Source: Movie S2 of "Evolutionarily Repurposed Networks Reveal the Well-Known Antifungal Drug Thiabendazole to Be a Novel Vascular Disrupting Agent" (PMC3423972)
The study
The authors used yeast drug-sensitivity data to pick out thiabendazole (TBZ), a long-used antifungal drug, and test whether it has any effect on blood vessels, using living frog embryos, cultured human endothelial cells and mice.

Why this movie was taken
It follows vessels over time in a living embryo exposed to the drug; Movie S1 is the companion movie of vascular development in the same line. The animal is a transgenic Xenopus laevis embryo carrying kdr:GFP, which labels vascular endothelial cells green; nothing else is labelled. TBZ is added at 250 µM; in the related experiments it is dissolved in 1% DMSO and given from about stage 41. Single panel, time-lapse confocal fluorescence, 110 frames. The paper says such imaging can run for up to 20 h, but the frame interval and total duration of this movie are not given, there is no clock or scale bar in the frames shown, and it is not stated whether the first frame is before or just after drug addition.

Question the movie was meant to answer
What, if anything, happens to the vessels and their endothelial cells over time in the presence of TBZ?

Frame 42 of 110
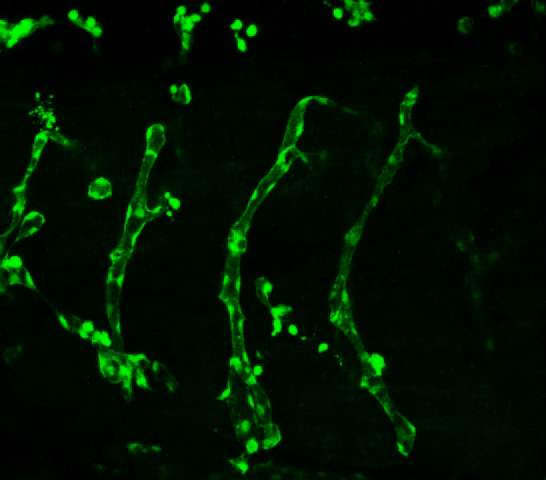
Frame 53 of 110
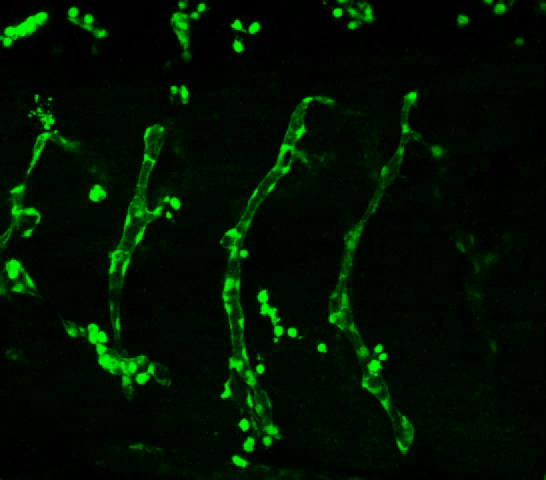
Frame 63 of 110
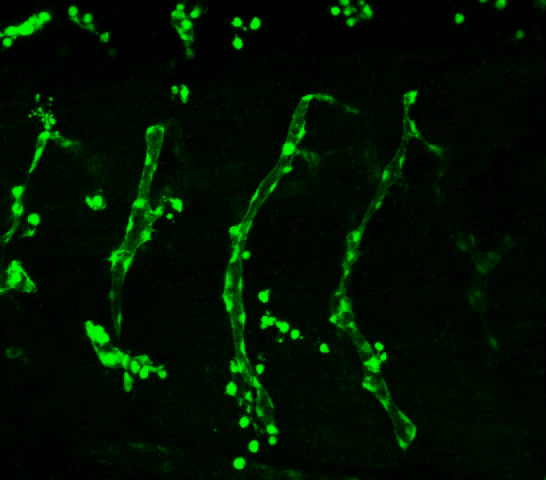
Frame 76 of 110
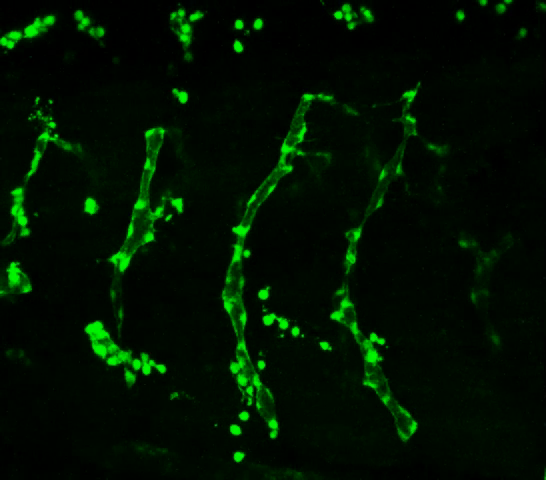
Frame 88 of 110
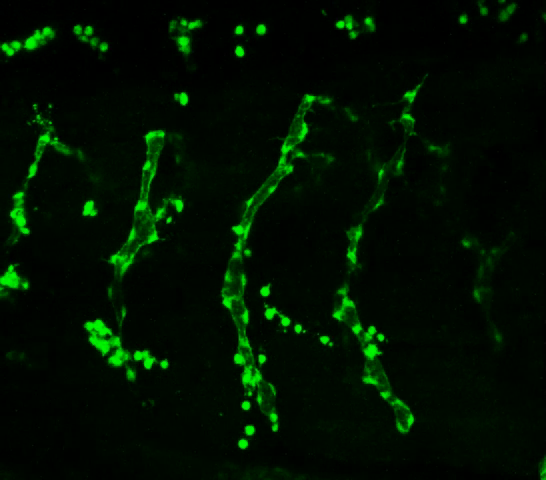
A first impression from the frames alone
Rounded remnants stay in a fixed, roughly regular row along the path of the lost tube. Seen: the tube cells first compact into a cluster and an upright cell. From about frame 50 they become a row of similar-sized balls with fine specks between them. The row hardly changes to the end, and the uppermost ball keeps a small stalk. Cells free in soft tissue would be expected to drift, clump or be cleared. Inference: an empty basement-membrane sleeve or leftover retraction fibres hold them in place, so the old vessel track outlives the vessel. The similar size and spacing also suggest one cell per ball, or a tube that broke up into regular droplets.

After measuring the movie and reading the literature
Rounded vessel cells stay lined up after breakup
In one drug-treated frog embryo, five rounded remnants of one broken side vessel ended in a line close to where it ran and held formation for about seven hours, but four of the five moved before settling, spacing was uneven, and what keeps them there was not tested.

The cause proposed for this row, an empty vessel sleeve, cannot be tested here: the film has no matrix or nuclear label, and the row was never washed out. What can be checked is the row itself, one case in one embryo.

It is real. Five bright balls replace a diagonal vessel between the middle and fourth segmental vessels and last to the end. The lower four are nearly straight, and from frame 60 to 100 all five change position within the group by at most about 3 pixels. The group shifts upward by 6.5 pixels, close to the fourth vessel but not the middle one; against a coarse tissue map it is off by 5-8 pixels.

Parts of the description fail. Gaps run from 14 to 30 pixels and sizes fall along the row. Four of five balls moved 6-14 pixels between frames 42 and 60, when a near-vertical stack of cells turned into the diagonal line. Only the rightmost was pinched off near its final site, about frame 16. The uppermost came from a side branch. In raw coordinates all five lie within about 3 pixels of the early vessel area; after a poorly supported tissue correction they lie 12-22 pixels off its axis. So nearness to the old path is likely but not firm.

Staying put is not special to this row. In a rough field-wide count, 26 of 39 bright bodies stayed within 8 pixels of the tissue map, though some sit in surviving vessels. One free ball moved 21 pixels and another cell 18. The simplest reading, inferred, is that rounded cells under the drug stop moving and keep the order they had in a narrow tube. Threads are visible early; later the gap median is close to background. A sleeve or fine fibres remain possible: isolated balls lie on former vessel area more often than chance, a biased test, and regrowth in the washout film overlaps the old path above chance, although its main branch took a new route and alignment was poor.

The paper prints this row in Figure 5A, draws lines of rounded cells in 5B', and shows dotted vessel lines in 3D and S6; controls in S7 show none. It reports retraction and rounding. Islands on collagen tracks and persistent sleeves are known in rats. What is left is a small measurement: in this one row, rearrangement first, then late stability.

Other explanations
(a) A leftover basement-membrane sleeve holds the cells. For: collinearity; overlap with the raw early mask (5 of 5 within 3.2 px); of 48 isolated balls below y=60, 56% lie in the early mask and 77% within 6 px, versus 16% and 28% of area (biased, since balls arise from vessels and some touch them); collagen IV tracks join islands in rat. Against: 4 of 5 balls moved before the line formed; warped-tube offset 12-22 px (unreliable); other balls move; no continuous GFP signal, though GFP would not show matrix. In Movie S3 19-33% of regrown area lay on the pre-drug tube (4-px margin) versus 9-13% by chance, which favours re-use, but alignment is poor and the main lower-left branch took a new route. About 20%. (b) Residual retraction fibres alone. For: early threads and specks. Against: gap median near background; undetectably fine fibres remain possible. About 15%. (c) Regular droplet-like breakup. Against: gap CV 0.35, falling sizes, compaction first. Under 3%. (d) Dying fragments. For: satellite specks; b4 and b5 dim about 21-23% over frames 60-100 and b1 about 17%. Against: persistence about 8 h; authors report persistent expression and recovery, though recovery followed a 4 h exposure. About 7%; b5 in particular may be an anucleate piece.

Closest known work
Nearest: PMC3423972 (opened; source): same movie and same row in Figure 5A; reports rounding and persistence. Left as new: only the measurement that this one row rearranged until about frame 60 and then held formation. PMC3655287 (opened; Kelly-Goss 2013): disconnected endothelial islands in regressed rat mesentery, commonly bridged by collagen IV tracks with pericytes; same stranded-cells-on-a-track idea, but adult, fixed tissue, natural regression. PMC6863948 (opened; Mukwaya 2019): acellular collagen IV sleeves outlast rat corneal vessels and are not re-used; slow regression, no rounded cells. Both cite Mancuso 2006 and Inai 2004; my attempts to open these (PMC1578604, PMC1618540) failed. PMC8125421 and PMC3427339 (search abstracts only): tubulin-binding vascular disrupting drugs, no single-cell fate.

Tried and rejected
Mean brightness along the b4-b5 gap first suggested a strand; medians and control lines showed specks instead. Path re-use in Movie S3, raw and drift-corrected, is weak because of large tissue shifts. Warping the early tube to later frames lacked landmarks. Backward tracks of b1-b4 before frame 42 jump between merged cells (b2 and b4 share one) and were replaced by montages. The field-wide track lost 13 of 57 bodies and mixes free balls with cells in surviving vessels, so it only shows that low mobility is common.

